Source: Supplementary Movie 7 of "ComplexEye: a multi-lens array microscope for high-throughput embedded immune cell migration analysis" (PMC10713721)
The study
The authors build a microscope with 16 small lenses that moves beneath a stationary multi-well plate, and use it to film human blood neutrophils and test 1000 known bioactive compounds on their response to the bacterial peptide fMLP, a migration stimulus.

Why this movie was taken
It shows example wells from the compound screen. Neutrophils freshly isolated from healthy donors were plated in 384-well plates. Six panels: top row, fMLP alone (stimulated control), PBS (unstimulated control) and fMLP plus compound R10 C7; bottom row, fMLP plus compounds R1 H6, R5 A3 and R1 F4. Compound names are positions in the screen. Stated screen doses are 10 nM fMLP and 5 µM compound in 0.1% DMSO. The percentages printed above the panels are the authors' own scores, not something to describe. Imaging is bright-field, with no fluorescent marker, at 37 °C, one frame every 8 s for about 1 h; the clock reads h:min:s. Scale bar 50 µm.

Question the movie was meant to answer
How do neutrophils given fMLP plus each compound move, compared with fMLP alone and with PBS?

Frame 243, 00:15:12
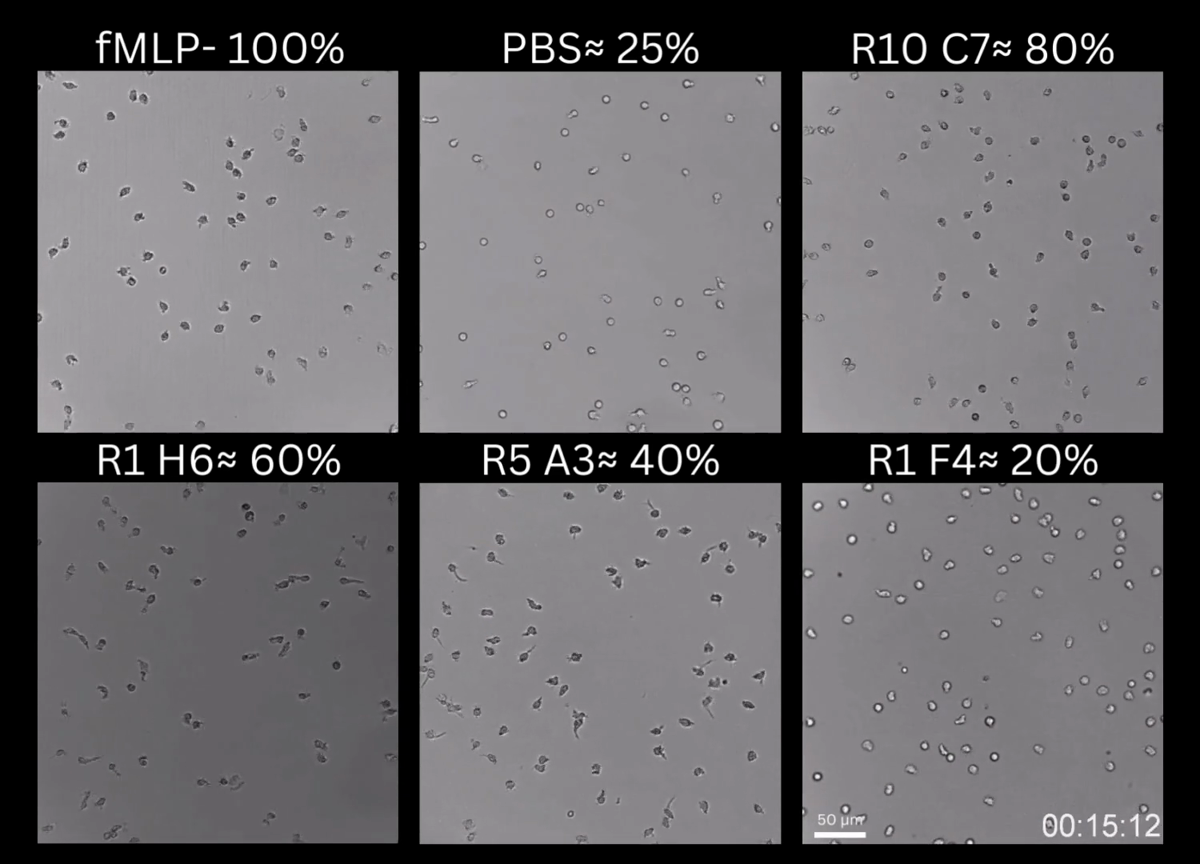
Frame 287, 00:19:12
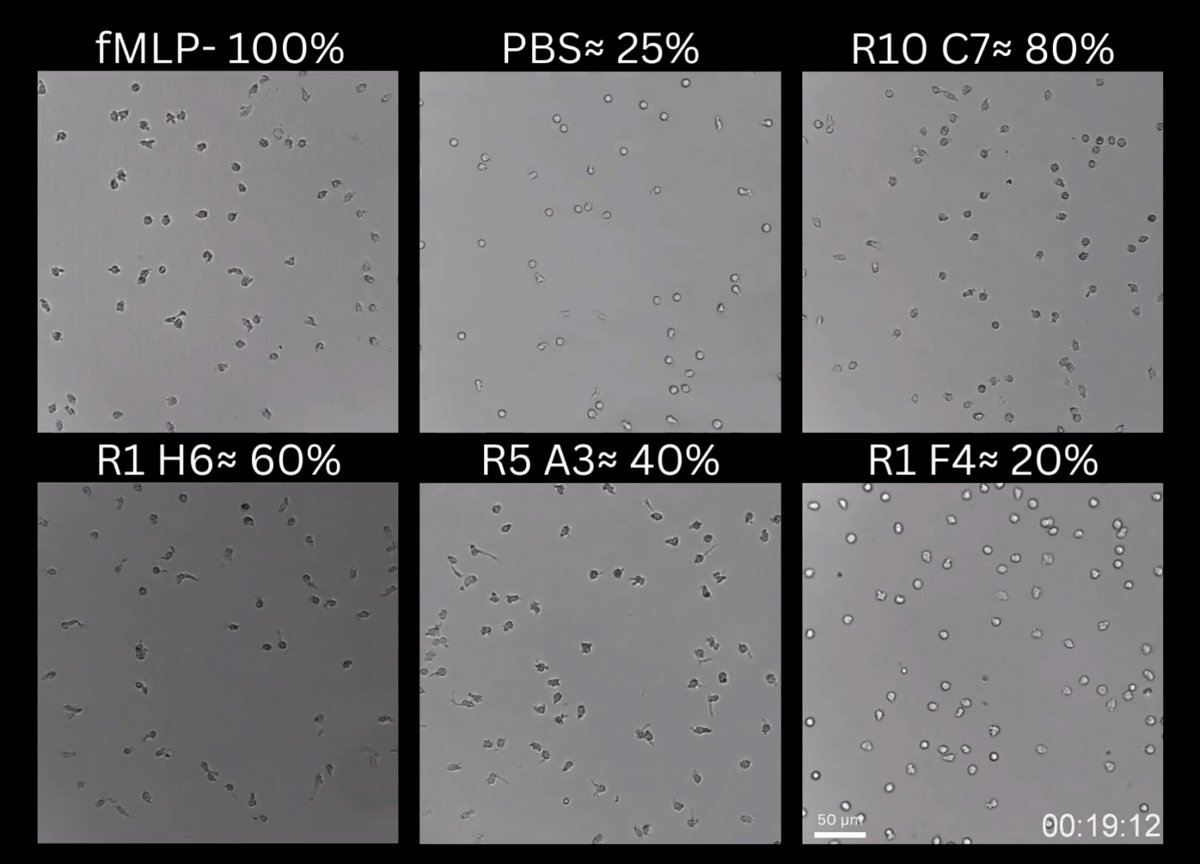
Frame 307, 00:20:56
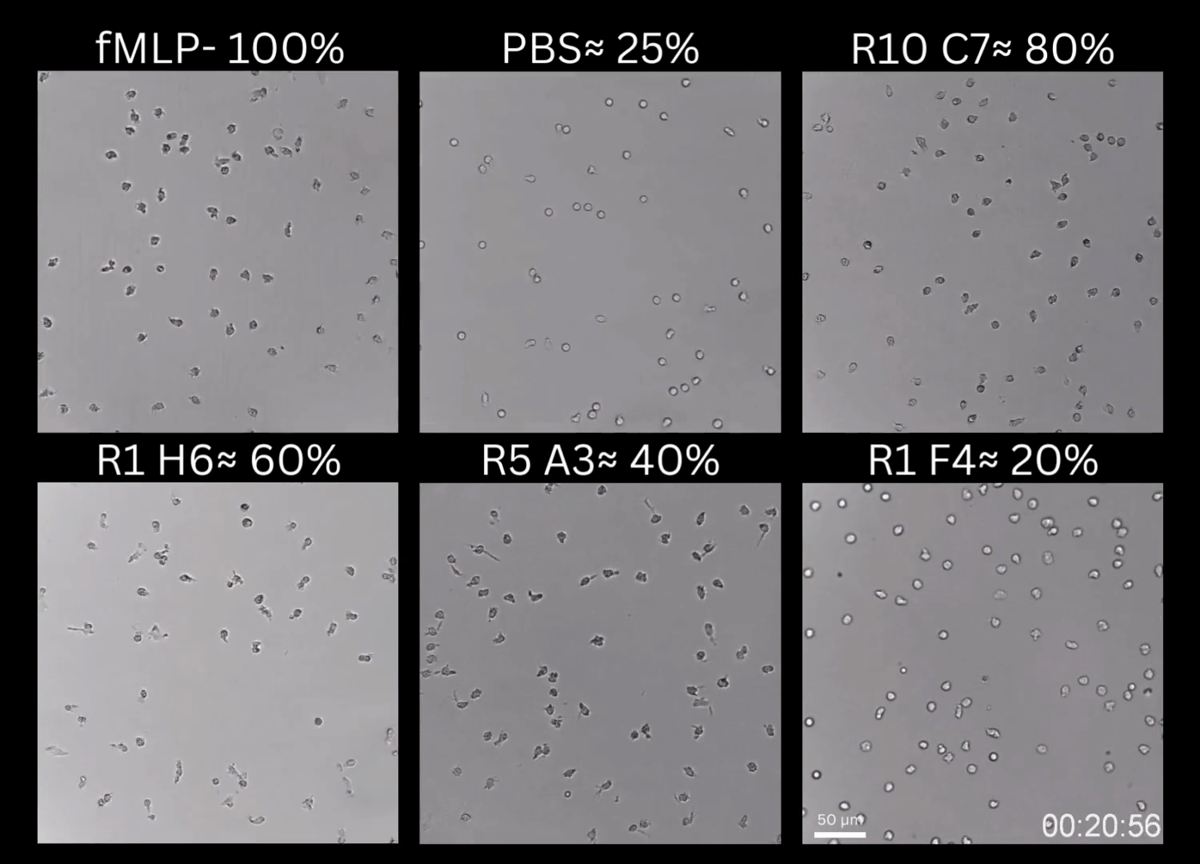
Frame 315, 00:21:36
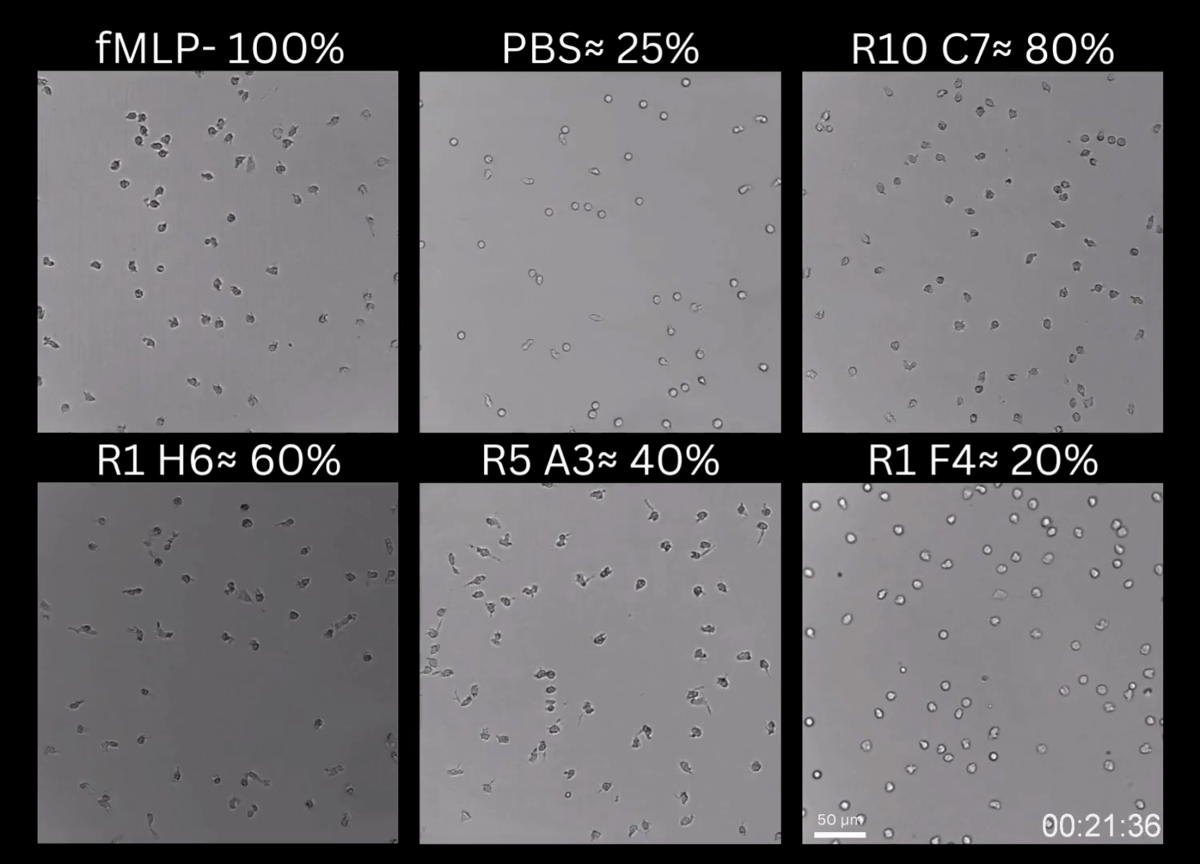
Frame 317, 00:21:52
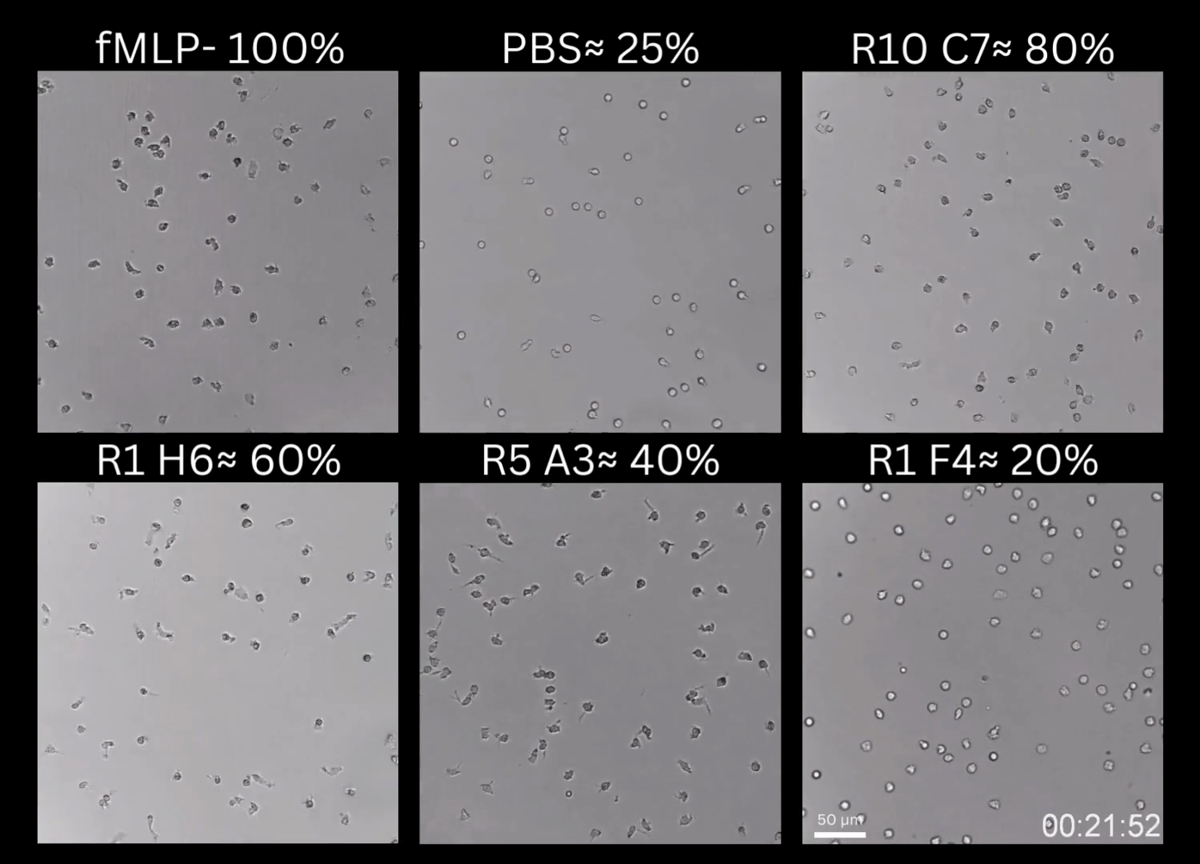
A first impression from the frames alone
Motile at first, then nearly arrested while still asymmetric: delayed loss of travel with R5 A3. Seen: R5 A3 cells rearrange almost as readily as fMLP cells for about 15 min. They slow between about 17 and 30 min and then mostly hold their sites, yet keep tails and spiky or lobed outlines. fMLP cells keep crawling over the same hour. Inference: the compound does not block fMLP sensing or the first polarisation; it exhausts or progressively disables something needed to keep travelling. Tails later bead, shorten or vanish without travel returning, so a held rear is not a sufficient explanation. Slow toxicity is an alternative.

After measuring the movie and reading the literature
White blood cells crawl first, then freeze
In one filmed well, neutrophils given a bacterial signal plus compound R5 A3 nearly all crawled in the first 15 minutes (70 of 76 tracks) but almost none did after 40 minutes (4 of 88), stopping mostly between 18 and 32 minutes while still changing shape for a further 10-15 minutes; why they stop is untested.

What is untested comes first: there is one R5 A3 well, no viability dye, washout or matched DMSO+fMLP well, and no second time course. The stop is seen; its cause is not.

What is seen. Among R5 A3 tracks, 70 of 76 moved more than a cell width within two minutes during the first 15 min, 58 of 74 at 15-30 min, 3 of 71 at 30-40 and 4 of 88 after 40 (drift-corrected). fMLP tracks stayed active, 48 of 50 early and 61 of 64 late. Median two-minute travel fell from about 9-10 µm to 4.0 and then about 1 µm. Image correlation without tracking agrees. Of 48 tracks followed to the end, 42 had a measurable stop, median 24.9 min, mostly 18-32.

The order is informative. After registering each cell on itself, shape change was still near the fMLP level for 5-10 min after travel ended, then decayed to almost nothing by 35-40 min. Cells thus lose travel first and shape change later, and end frozen in uneven outlines rather than as PBS-like rounds.

Against my reading. The R5 A3 picture drifted 12-16 µm early, which my first check missed; correction lowers early travel slightly and leaves the arrest. Early speed was only about 60-65% of the fMLP well shown, so an early partial effect, or a donor or round difference, is possible. PBS cells also quieten. Solidity does not distinguish late R5 A3 from PBS, and long outlines also occur in fMLP. My earlier claim that fixed debris proves steady focus was wrong: most of it was cells. The one strong speck loses about 14% depth against about 28% for cells, so paling is only suggestive of injury.

Explanation. A slow-acting loss of motile capacity fits best; general injury is at least as likely as a specific target, particularly as shape change also ends. A stuck rear alone fits poorly.

Source paper. Supplementary Figs. 6 and 7 and Table 1 give R5 A3 about 9 µm/min, about 45% moving cells, 58.6% slowing and NF-kB as target. These are hour averages; the delayed stop is not described in the parts read. Such averages mix a moving and a stopped phase.

Nearest opened paper: PMC9630475, progressive speed loss with normal polarisation in infected neutrophils, over hours. New here is only this well's 18-32 min arrest and its order. Replicate time courses, viability dye and washout would decide.

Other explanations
1. Slow toxicity or death (about 40%; overlaps the best explanation). For: shape change falls to near zero after travel stops, tails bead, cells pale more than the speck (about 28% against 14%). Against: number and area steady; paling partly optical. Viability untested.

2. Held tail or adhesion as primary defect (about 15%). For: long tails in close-ups at about 22-45 min. Against: bodies stay put after tails shorten; the rise in long objects is modest, peaks at 36 min after most stops, and reaches 0.22 in one fMLP frame. R14 D2 tails are longer without arrest. I did not time tails cell by cell.

3. Natural settling or waning of fMLP (about 10%). For: PBS quietens. Against: fMLP, R1 H6 and R10 C7 remain active.

4. Well or plate-position effect (about 15%). For: R5 A1, A2, B1, B2 beside A3 are non-evaluable; this well has early image drift of 12-16 µm; the fMLP control shown is one well serving compounds from several rounds. Against: low average speed was reproduced in validation, though not its time course.

5. Drift, tracking or focus artefact as the whole effect (<3%). Drift-corrected numbers keep the arrest; correlation without tracking agrees.

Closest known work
Nearest opened: PMC9630475. H. pylori-infected human neutrophils polarise normally but progressively lose speed to fMLF through failed uropod retraction. Same: sensing kept, travel lost progressively. Differs: infection, 4-8 h, elongation as cause. It also reports blebbistatin and Y-27632 causing elongation with normal polarisation.

PMC9247543 (opened): withaferin A, reported to interfere with NF-kB signalling, inhibits equine neutrophil migration without short-term dye-exclusion death; 30 min pre-treatment, end-point assay, no time course. Not shown to be R5 A3.

PMC3882058 (opened): PF1052 and sterigmatocystin, given beforehand, stop mouse neutrophils to fMLF with loss of motility and polarity; PF1052 cells are round.

PMC3808352 (abstract only): filamin-A loss, retraction defect. PMC3685219 and PMC3603909 (abstracts only): BAY 11-7082 off-targets and NF-kB-independent death; relevant only if R5 A3 is such a drug.

Left as new: a 18-32 min delayed arrest in one compound well, with shape change outlasting travel by about 10-15 min.

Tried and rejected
My first sharpness control was wrong: most of its "fixed debris" were cells, shown by the mosaic; only a few specks are real, and two of four automatic speck tracks (C, D) wandered off in a check. My first drift check covered only later frames; early drift of 12-16 µm was missed and is now corrected without changing the result. Paling as firm evidence of injury: withdrawn to suggestive. Sudden paling at each stop: not seen. Held tail as sufficient cause: not supported. Unregistered shape-change measure mixes movement with shape; replaced by the registered one. A check gave no output and was replaced by a check.

